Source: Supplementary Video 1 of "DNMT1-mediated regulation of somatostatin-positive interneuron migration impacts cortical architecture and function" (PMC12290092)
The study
The authors delete the DNA methyltransferase gene Dnmt1 in postmitotic somatostatin (SST)-expressing cortical interneurons of mice, and examine the development of these cells and of the cortex. The interneurons are born in the basal telencephalon and migrate into the cortex.

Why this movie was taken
It is the control (Sst-Cre/tdTomato, Dnmt1 intact) for a matching movie of the Dnmt1 knockout; the genotype comes from the file order and supplement, not from a label in the frames. It shows a living 350 µm coronal brain slice from an embryonic day 14.5 mouse in culture. TdTomato, shown in grey, marks cells of the SST lineage. Single panel, maximum projection of a z-stack (8–10 µm steps), one frame every 15 min; the printed clock runs from 0.00 to 20.75 hours. Scale bar 100 µm. Dashed lines and labels mark the marginal zone (MZ), cortical plate (CP), ventricular zone (VZ), and the dorsal and lateral sides.

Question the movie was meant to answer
How do the labelled interneurons move in the control cortex over this period: by which routes, in which directions and how fast?

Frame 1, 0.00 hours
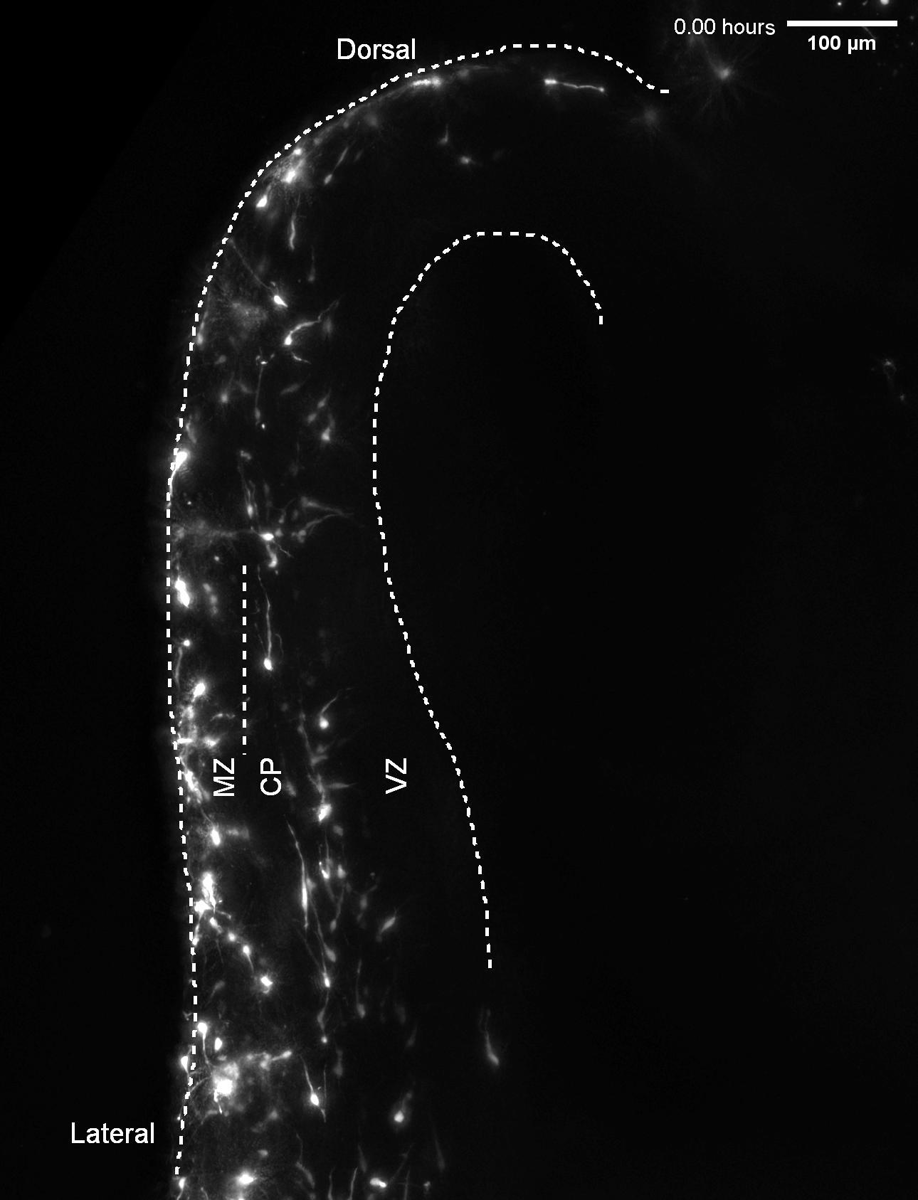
The labelled cells are young SST-lineage interneurons, already postmitotic, that were born in the basal telencephalon and are now colonising the cortex. In other work, such cells travel tangentially in a superficial stream through the marginal zone and a deeper one through the intermediate and subventricular zones, then turn radially into the cortical plate. Each extends a branched leading process that samples guidance cues such as CXCL12, after which actomyosin and microtubule motors pull the nucleus forward in jumps. With Dnmt1 intact, this slice provides the baseline for routes, directions and speeds.

At the start, the cells already occupy both corridors. They crowd beneath the pia laterally and form a looser band deep to the cortical plate, while the dorsal cortex holds few, as expected if they enter from the lateral side. Many deep-band cells have a compact soma with a long process pointing dorsally, so they are probably polarised for dorsal travel; a still frame cannot prove it. Others lie obliquely or radially between the streams and may be switching layers. The ventricular zone is almost empty of labelled cells. Some lateral marginal-zone cells overlap in bright clusters, where the projection hides whether they are moving or settled.

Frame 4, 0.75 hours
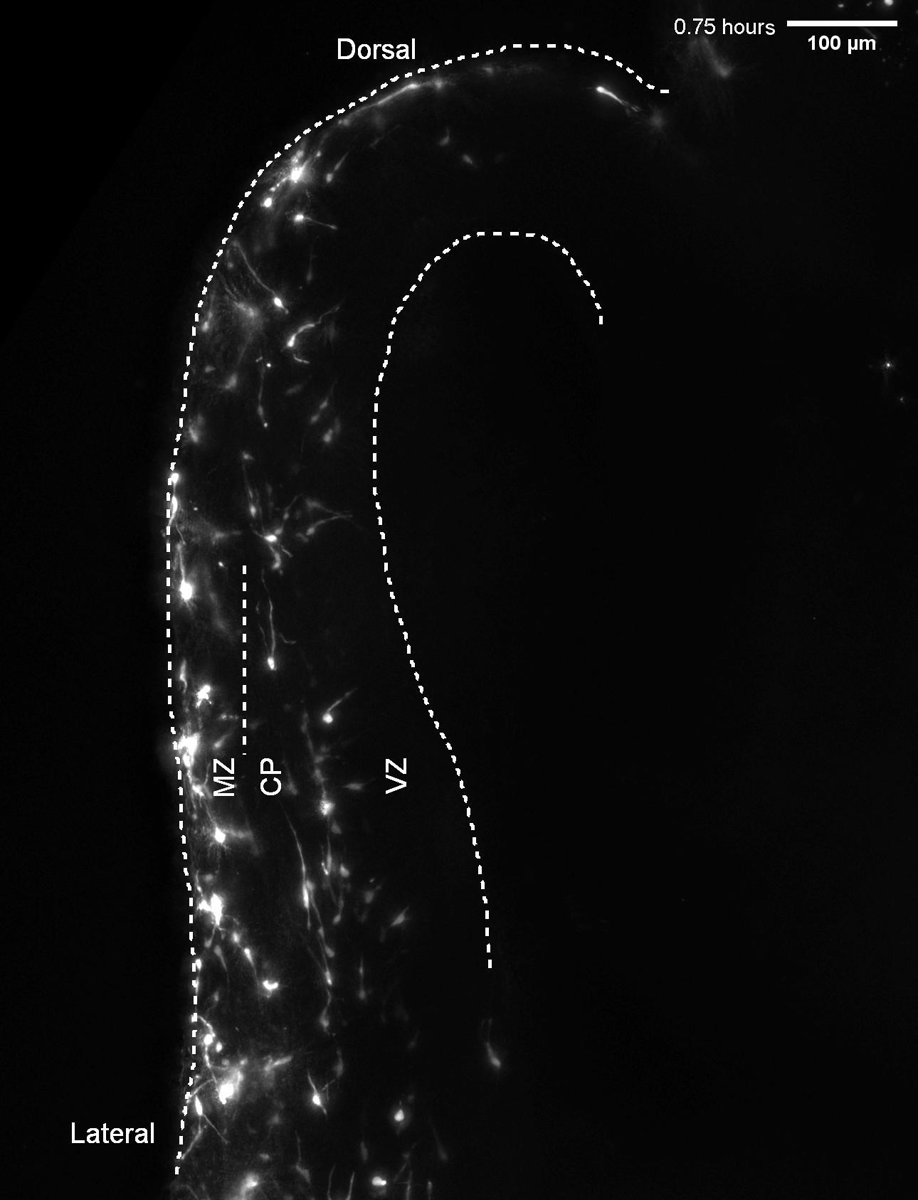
The interneurons have begun to move, but unevenly: over these 45 minutes the clearest travel is beneath the pia. One dorsal marginal-zone cell moves medially, its soma reaching roughly where its leading tip had been, about 45 µm in 0.75 hours (near 60 µm/h). Its largest step falls in the middle interval, and it keeps a process ahead of it, consistent with process extension followed by nuclear pulling, although 15-minute sampling cannot resolve each jump.

Marginal-zone traffic may not be one-way: a bright cell against the lateral pia appears to extend and shift laterally, though overlapping neighbours could mimic this.

In the deep band, most somata barely move beyond slight slice drift, even those with long dorsal processes. These cells are probably pausing between jumps, so polarity alone does not show that they are travelling. One lengthens its process obliquely toward the ventricular side while its soma stays put, probably exploring before choosing a path.

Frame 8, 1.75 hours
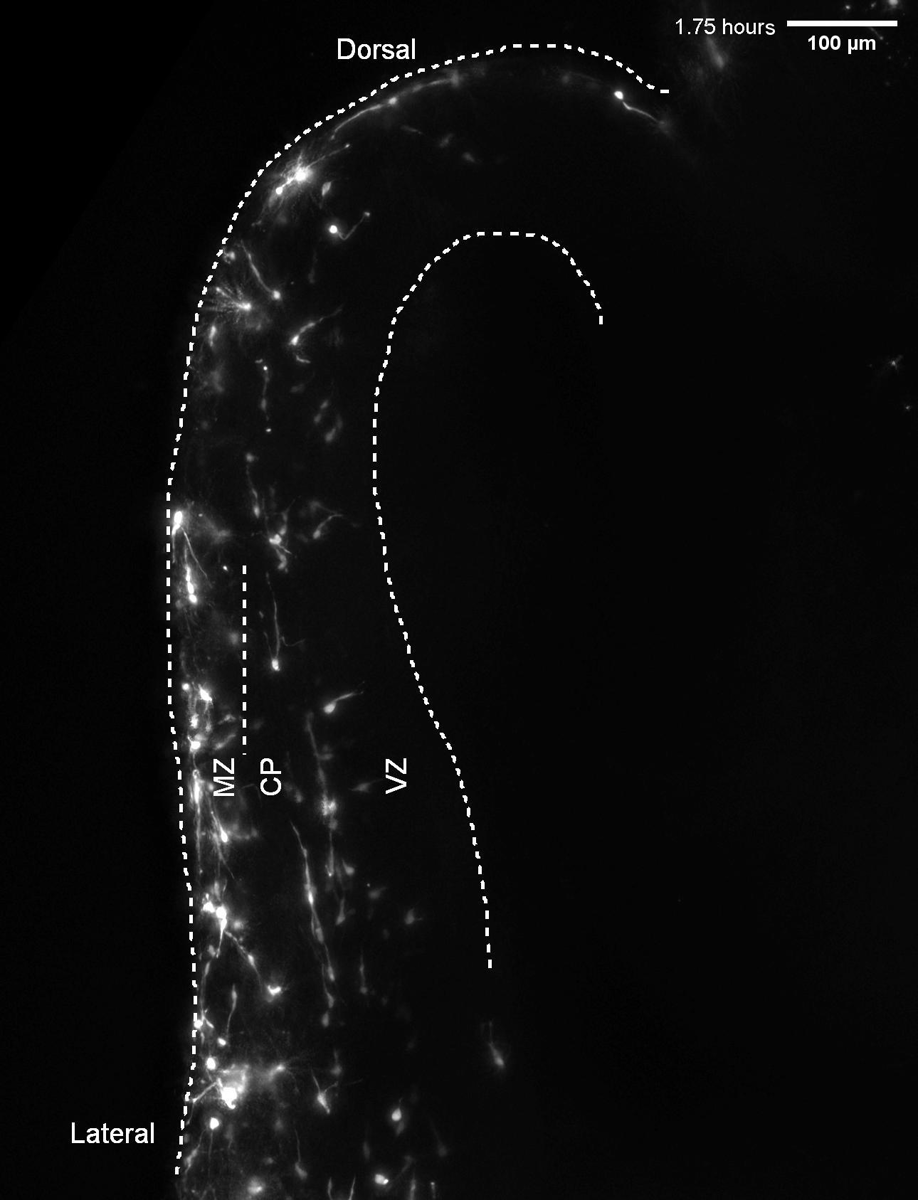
The interneurons migrate in jumps, and both the jump and the change of course are clearer now. Below the dorsal marginal zone, one cell first lengthens a process and creeps. Its soma then advances roughly 20 µm between 1.25 and 1.50 hours and nearly stops while a new, bent process reaches dorsomedially. It covers about 30 µm in the hour, and probably steers by choosing a new process before the next nuclear pull.

Traffic beneath the pia does appear to run both ways. The bright lateral cell suspected earlier shifts about 35–40 µm laterally, mostly within 30 minutes, then stalls behind a laterally directed process. The most medial marginal-zone cell now advances only 10–15 µm, well below its earlier pace. One lateral cluster loosens, so some of its cells are probably mobile.

Deep-band somata still mostly hold position. The cell with the oblique process elongates its soma and edges about 10 µm into it, suggesting that exploration is becoming translocation.

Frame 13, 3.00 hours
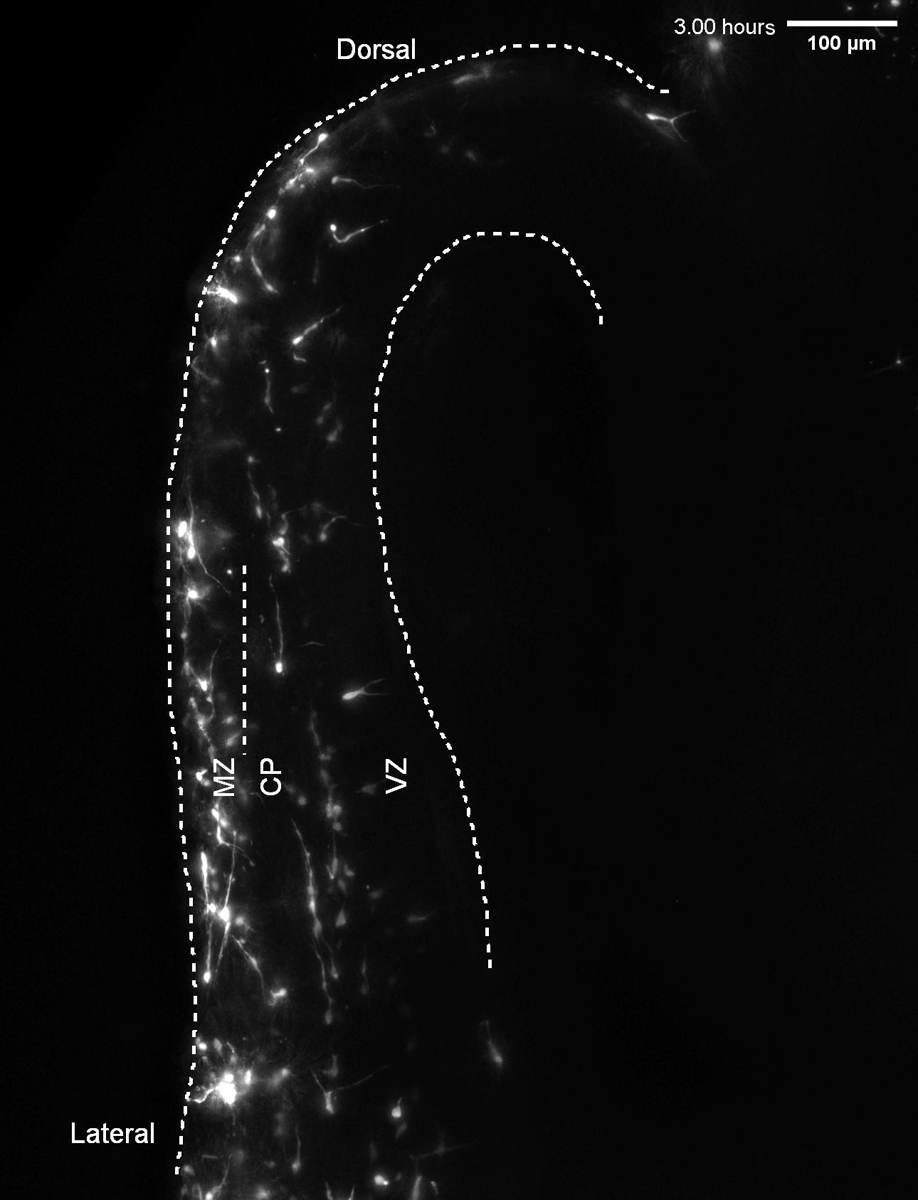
The interneurons keep cycling between exploring and jumping, and the deep cell with the oblique process now completes a cycle. Its process lengthens first, then forks, and the soma follows mainly after 2.50 hours, ending about 20 µm closer to the ventricular side. This supports the earlier guess that exploration would become translocation, and shows that deep cells can leave the tangential route. The most medial marginal-zone cell advances about 35 µm (near 30 µm/h) and also ends with a forked leading process, probably comparing directions.

The largest move is a lateral one: beneath the dorsal pia, one soma follows its laterally directed process by about 70 µm (near 60 µm/h), almost 30 µm of it in the last 15 minutes, and reaches the bright cluster where the cortex curves. The chain now seen there therefore includes an arrival as well as cells spreading out of the cluster. A neighbour with radiating processes shifts roughly 25 µm toward the pia, a radial move. Farther laterally, one soma slides about 60 µm laterally close to the pia, while another appears to travel dorsally about 30 µm in the last half hour, so superficial traffic is two-way there too.

The cell with the bent process has not yet moved its soma, although that process keeps growing. Most deep-band somata also remain paused.

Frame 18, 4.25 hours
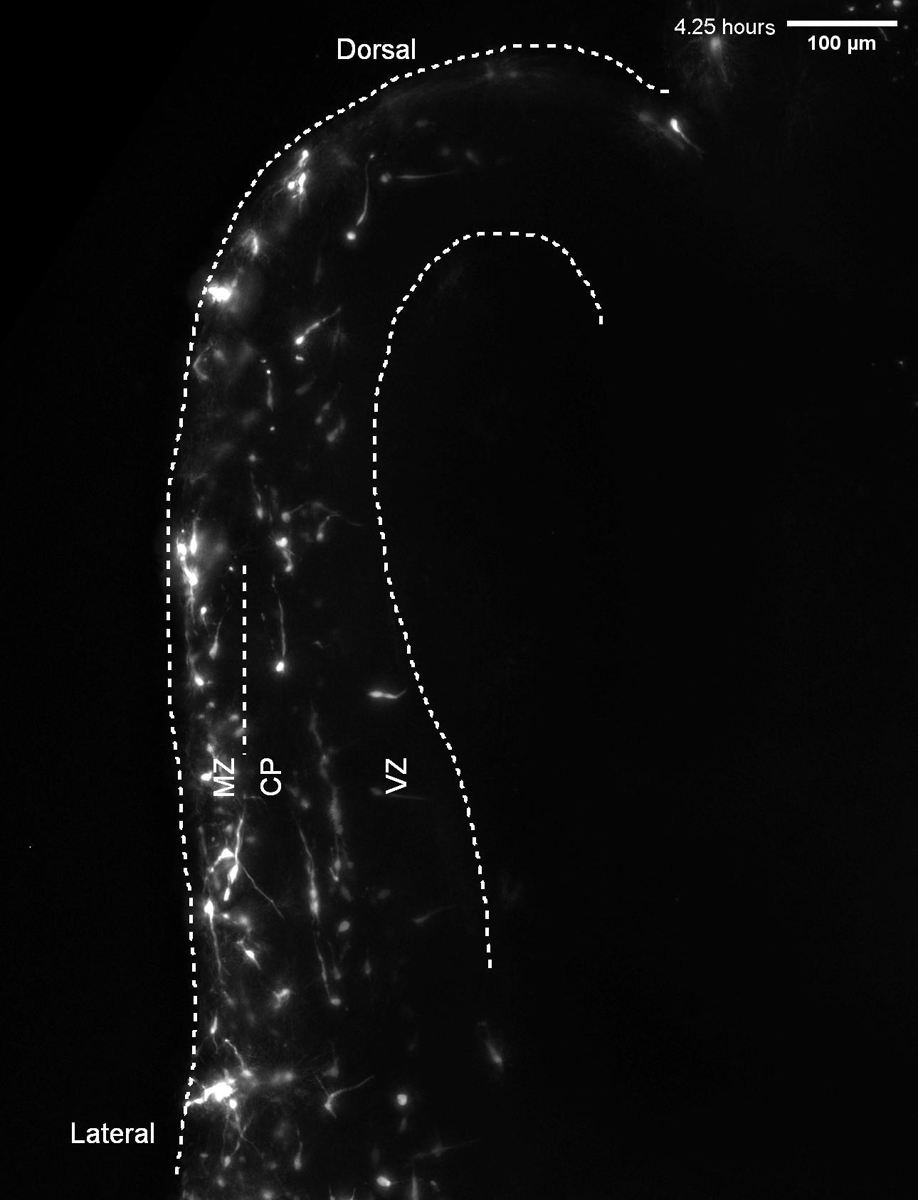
The interneurons now resolve competing processes, and the soma tends to follow the one that remains. The ventricle-bound deep cell withdraws one fork, keeps the process facing the ventricular surface, and creeps fairly steadily into it by about 24 µm (near 20 µm/h), so not all of its travel is in abrupt jumps. The most medial marginal-zone cell also replaces its fork with one process, now curving deeper, and advances only about 15–20 µm.

The cell with the bent process fits the steering guess. Its soma waits until about 3.75 hours while the outer process reorients toward the pia, then slips about 15 µm into the first, inward-running segment, so the nucleus rounds the bend and the process beyond it straightens. Close by, a second cell moves its soma about 45 µm into a long medial process, mostly after 3.50 hours. A swelling appears ahead of its soma first, as in other migrating interneurons (PMC7642122), although the tip of the bent process overlaps it.

In the lateral marginal zone, one soma appears to climb dorsally along a long process by about 40 µm, while a branched neighbour parks and sends a process obliquely into the cortical plate, probably probing a layer change. Deep-band cells mostly stay paused, as does a cell in the plate whose long dorsal process persists.

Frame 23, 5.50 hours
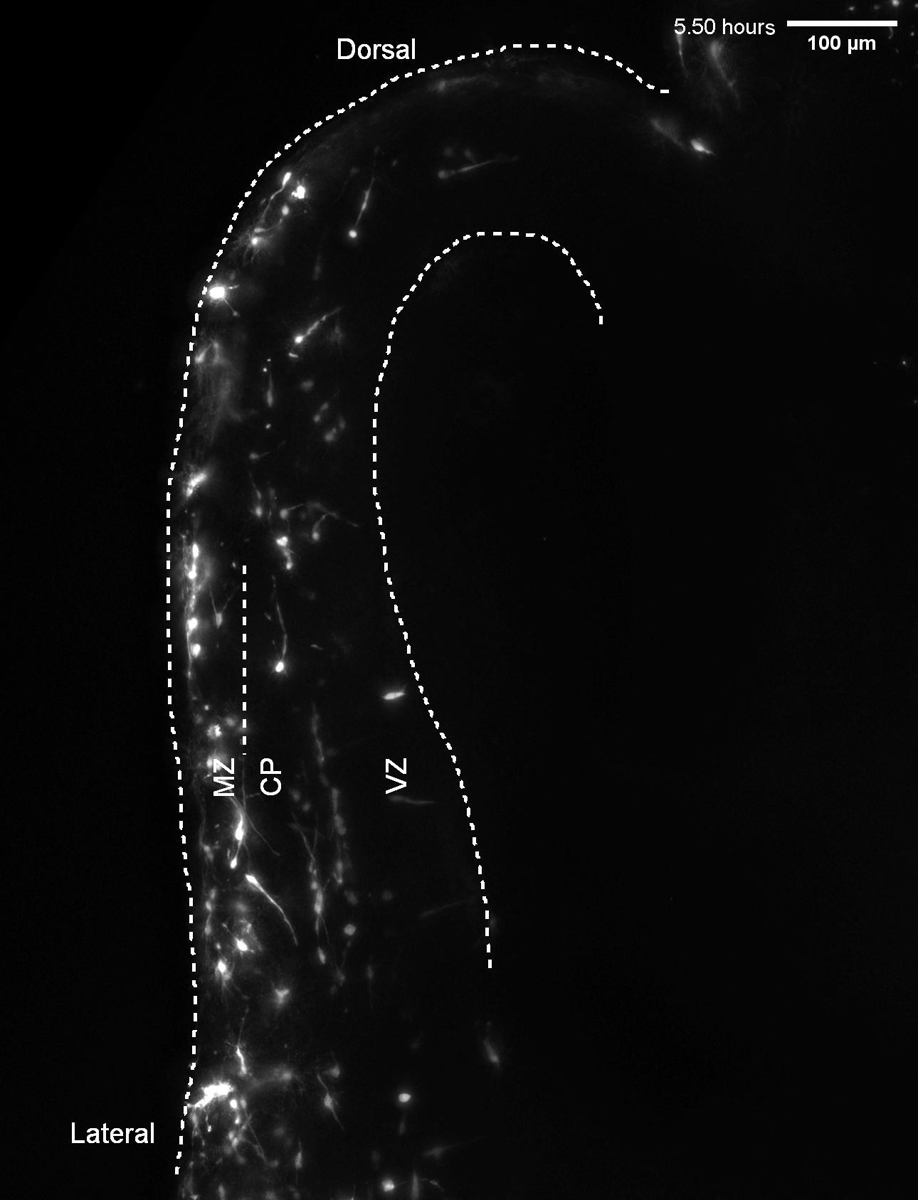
The interneurons now show probing turning into a change of layer. The branched lateral marginal-zone cell commits to the process it had sent obliquely into the cortical plate: its other branches disappear, its soma jumps about 20 µm between 4.75 and 5.00 hours, then slows, for roughly 30 µm in all. It heads deeper and laterally, so layer entry need not be strictly radial. An overlapping neighbour instead slides dorsally about 40–45 µm (near 35 µm/h), so adjacent cells probably respond differently to shared cues, although their overlap makes identities less secure.

Beneath the lateral pia, another soma climbs about 30 µm dorsally. The most medial cell creeps medially and deeper by about 30 µm. Under the dorsal cortex, the second cell continues its medial course: its soma jumps about 35 µm between 4.25 and 4.50 hours, reaches about 45 µm by 4.75 hours, then pauses while its leading process lengthens, another pull followed by renewed extension.

The ventricle-bound cell slows to about 14 µm and shortens its leading process, perhaps pausing. The bent-process soma and most deep-band somata stay parked, but the outer end of the bent process branches and swings medially, probably choosing a new heading.

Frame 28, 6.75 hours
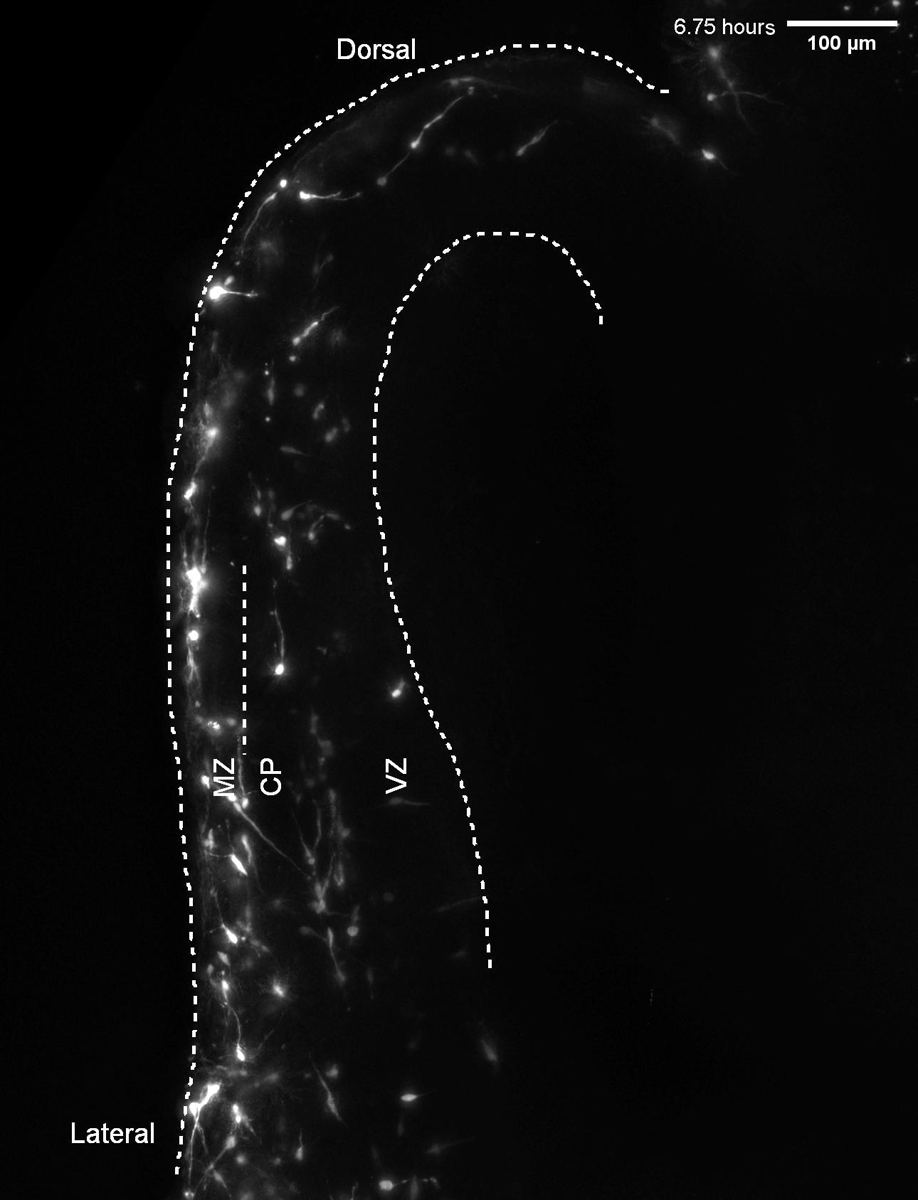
The interneurons beneath the dorsal cortex enter their fastest sustained run so far, as two cells in line. The leader is the cell with the bent process: after its long wait the soma covers nearly 100 µm between 5.75 and 6.75 hours, about 37 µm of it in the first 15 minutes, always into the process it had already swung dorsomedially. This supports steering by process choice before nuclear pulling. A dimmer cell leaves the superficial cluster behind it, extends its own process to the leader's rear and follows much the same path by about 90 µm. The pair may share a substrate, or the follower may track the leader. Farther medially, the cell that jumped earlier advances about 70 µm by 6.25 hours, then pauses.

Laterally, the cell I described as committed to the cortical plate withdraws its deep process and edges back about 15–20 µm; that commitment was premature. Its neighbour climbs about 25 µm, and a long oblique process from the same spot now spans the plate to the deep band, though overlap hides its owner.

The ventricle-bound cell stops near the ventricular surface and swings its process dorsally. In other work, interneurons probe the ventricular surface and may turn back (PMC1950908); repolarisation here would fit, but no departure is visible. In the plate, the parked cell loses the outer part of its long dorsal process.

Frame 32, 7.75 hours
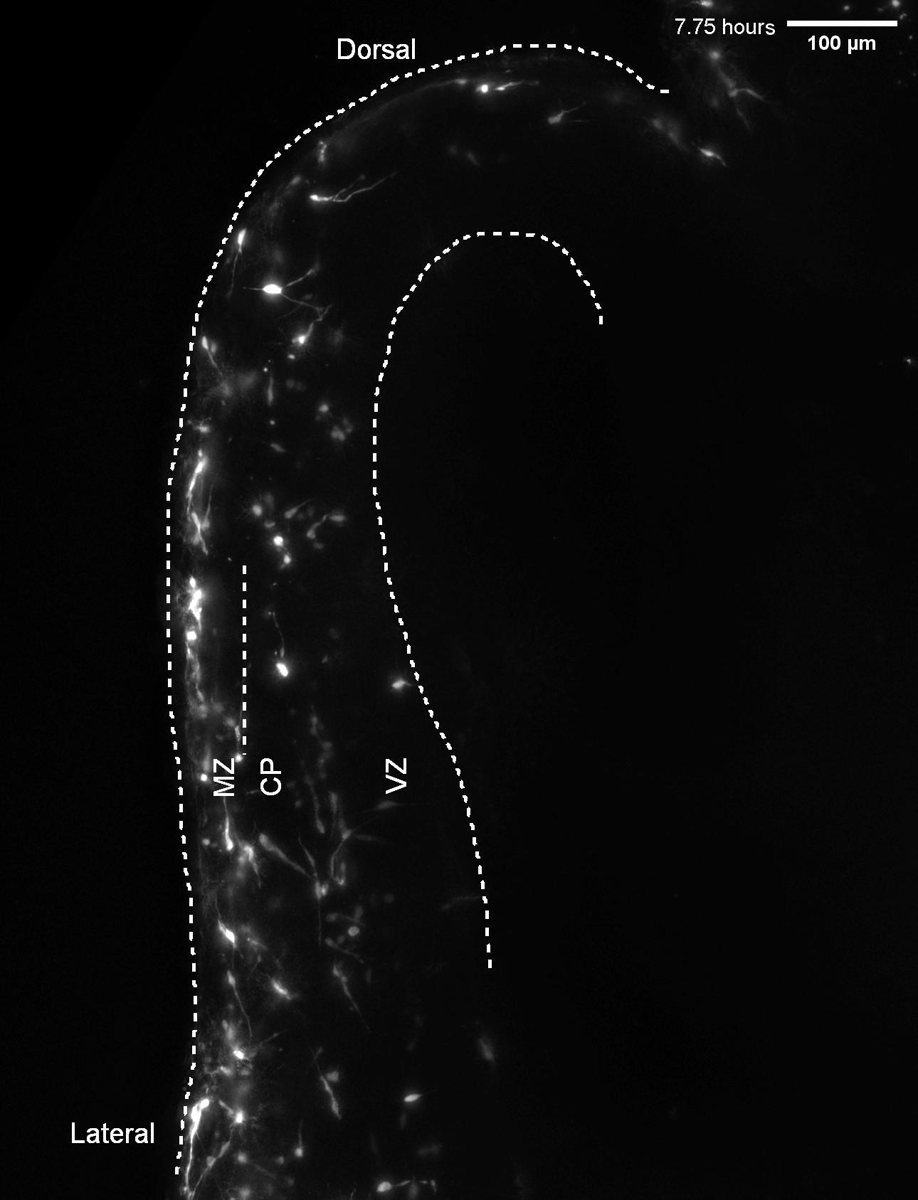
The interneurons where the cortex curves dorsally now clearly switch layers and move in opposing directions. A bright cell beneath the pia holds still until 7.00 hours behind an inward process, then its soma stretches and slides about 50 µm deeper, mostly after 7.25 hours. It leaves a thin trailing process and ends with a forked leading one. This is radial exit from the marginal zone, probably by nuclear pulling along a chosen process, although its final layer is unsettled. Just dorsal to it, another cell travels laterally about 60 µm along the pia, more than half between 7.00 and 7.25 hours, confirming two-way traffic.

The leader of the dorsal pair covers another 75 µm in half an hour (near 150 µm/h), then nearly stops beneath the pia at 7.25 hours. The follower keeps coming, about 90 µm by 7.50 hours, and by 7.75 hours merges with the stalled leader's signal. Cultured interneurons in other work peak near 130 µm/h (PMC7642122), so such a burst is plausible.

Laterally, the owner of the long oblique process now follows it: its soma slides about 45 µm from the marginal-zone border into the plate, nearly all by 7.50 hours. The ventricular cell stays parked.

